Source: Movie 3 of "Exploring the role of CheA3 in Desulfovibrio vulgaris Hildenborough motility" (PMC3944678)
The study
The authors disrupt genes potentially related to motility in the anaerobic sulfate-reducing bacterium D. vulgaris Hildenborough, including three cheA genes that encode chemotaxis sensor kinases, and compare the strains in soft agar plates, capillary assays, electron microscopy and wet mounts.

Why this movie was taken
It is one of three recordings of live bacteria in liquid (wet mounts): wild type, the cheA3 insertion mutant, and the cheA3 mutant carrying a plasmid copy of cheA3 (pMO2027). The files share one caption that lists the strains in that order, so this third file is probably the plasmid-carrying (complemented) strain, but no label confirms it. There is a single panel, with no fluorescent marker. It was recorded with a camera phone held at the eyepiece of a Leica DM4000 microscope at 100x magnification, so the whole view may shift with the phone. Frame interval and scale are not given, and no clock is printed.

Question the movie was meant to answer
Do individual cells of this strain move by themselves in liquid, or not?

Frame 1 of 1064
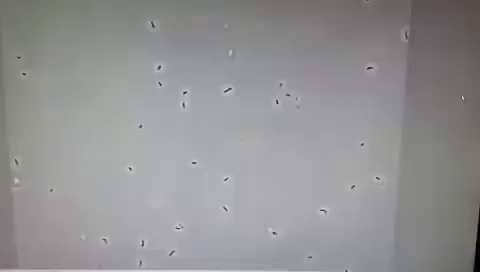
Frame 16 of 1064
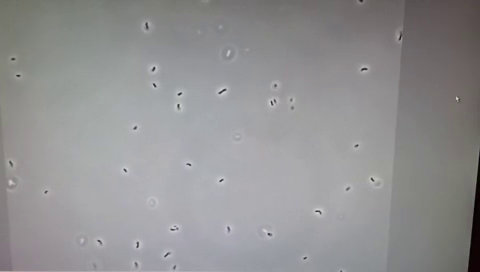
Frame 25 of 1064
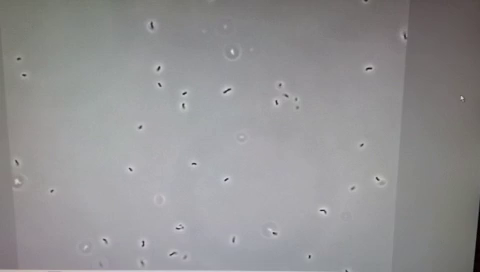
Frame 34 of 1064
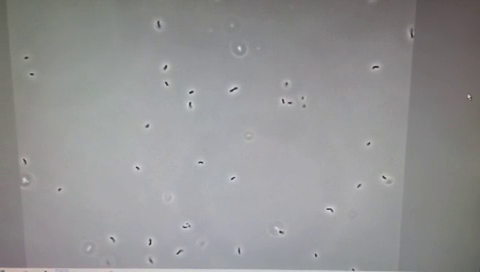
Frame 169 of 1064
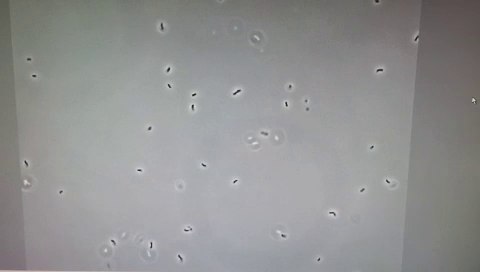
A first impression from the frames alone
Possibly one cell circles tightly almost throughout: clockwise while dark, counterclockwise while pale. Frames 1 to 34 show a dark rod in the upper right cluster making clockwise loops about two body lengths across. It then breaks out, runs toward the centre and goes pale. From about frame 92 a pale body appears in nearly every sheet frame within a small territory between the centre and this cluster. It later drifts past the cluster and makes counterclockwise loops under two body lengths across (frames 823 to 1063). If this is one cell, tight circling is its own lasting trait, while the sense of turning depends on depth or surface. It would be a stronger single-cell test than pooled arcs, and would show how a swimmer can stay put without a tether. Linking the early and late loopers is inference across sampling gaps, and other pale cells pass nearby.

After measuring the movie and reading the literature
One bacterium circles tightly, mirror-wise at two depths
One swimming Desulfovibrio, followed through the whole film, makes loops about two body lengths wide, clockwise at one depth (about two turns) and counterclockwise at nearly the same size (about 31 turns) after it moves once to a second depth, which is probably the opposite glass wall.

Three things cannot be tested here: where the glass walls are, which way the flagellum turned, and whether other cells would do the same. The looper changed circling sense only once.

The first reader suspected that a dark cell looping clockwise early and a pale cell looping counterclockwise later were one bacterium. They are. After alignment on stuck cells, one body is followed through all 532 decoded frames. Its dark-to-pale change is visible step by step, and the crossings with other cells were checked.

While dark, it makes almost two clockwise turns, fitted at 10.2 px across. While pale, it makes about 31 counterclockwise turns; 19 of 19 equal-length windows are counterclockwise, with a median of 10.5 px, or two body lengths. Circling is not unbroken: four stretches are wide or nearly straight. In one, frames 713-741, the cell darkens again but does not circle clockwise; it then returns to the pale depth and resumes its loops.

The defocus ring stays nearly constant while the cell circles and changes when it runs straighter. This is expected of a swimmer held at a wall, where drag on body and flagellum bends the path and the opposite wall mirrors it (established theory). In the file listed as wild type, pale tracks turn counterclockwise 49 to 3 and dark ones clockwise 7 to 0. Here, without the looper, the counts are 10 to 4 and 7 to 1, a weaker result with five exceptions. The mutant file has too few pale tracks to test. The two-wall explanation is therefore inferred, though likely.

The main rival is motor reversal at one wall, as in H. pylori. The path shows no retracing at the switch, and depth predicts sense in most other tracks, but reversal is not excluded.

The loops are unusually small. Other swimmers here have median path diameters of 64-80 px and a minimum of 14.6 px; none in the other files sustains such loops. Short, slow small-loop windows do occur elsewhere. Those checked were a wandering cell here and shared jitter in the mutant file; two minor cases were not inspected. The looper's radius recurs at both depths, so its cause probably travels with the cell: body shape, flagellum or a load. The images cannot choose.

The source paper says only that the strains are motile in wet mounts, and no opened figure shows paths. The physics is known; what remains new is one cell's mirrored, size-conserving circling in this species.

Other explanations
1. Several cells mistaken for one: under 5%. All kept frames link; crossings inspected.
2. Motor reversal at one wall, which also flips sense: about 15%. For: the flagellated cell could reverse; known in H. pylori; the looper switched only once; exceptions to the depth rule exist. Against: no retracing in frames 45-100, the flip coincides with a depth change, and 49 of 52 pale and 7 of 7 dark wild-type tracks follow depth.
3. Tethered cell: under 3%. Loop centre wanders roughly 100 px and the cell changes depth.
4. Bulk helical or chiral swimming: about 5%. Fixed defocus while circling argues against it.
5. Attached load, bent body or damaged flagellum as the cause of tightness: not a rival to a cell-bound cause, and not distinguishable here. A sticky patch of glass is unlikely because the radius recurs at two depths and many positions.
6. Phone motion or common jitter: excluded for the looper by registration. It does explain the small loops in the mutant file, where 12 simultaneous tracks turn together (median correlation 0.84).

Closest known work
All opened as keyword passages, not read in full.
PMC7834020 (H. pylori), nearest: cells circle near a glass wall by the same drag mechanism, and one cell changes sense by reversing its motors. Differs: one wall, with reversal; here sense goes with depth.
PMC4438609 (E. coli simulation): CW at a solid wall, CCW at a slip or air interface; curvature depends on the surface; uses R = 40 um from experiment. No single cell moved between walls.
PMC5155295 (P. aeruginosa on glass): curvature inversely related to speed, cited mean circle radius 14.6 um; its tight class is zigzag.
PMC12423643 (3D tracking between two surfaces): dwell near upper and lower walls; circle sense absent from returned passages.
PMC13078776 (E. coli lanes): one-sided circling chirality.
Left as new: one D. vulgaris cell keeping an unusually small loop size with mirrored sense at two depths. Opposite apparent sense at opposite walls is established theory, stated from knowledge.

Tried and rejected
Smoothed loop estimates (7.4 px) were biased low; circle fits replaced them. Counts of other cells in checks still contained a piece of the looper; a check removes all three pieces, and p rises from 0.009 to 0.02. The idea that small defocus changes tune loop size while circling was not significant without the dip (rho -0.25, p 0.11). Within-track depth switches in other cells: 4 tracks per file, 2 following the rule in each and 0 opposed, but one main-file case is the looper. A search with no speed cut found small near-full-turn windows elsewhere: a slow pale CW cell here (frames 657-761, 10-17.5 px), which on inspection wanders without closed repeated loops; one slow wild-type track (171-285, 3.3 px, 0.27 px per frame; not inspected); and many mutant tracks with shared jitter, with one later mutant pair of windows (389-427, about 13 px) not inspected. So 'no small loops elsewhere' holds for sustained swimming loops, not for every short window. Body curvature was not measurable at 5 px.

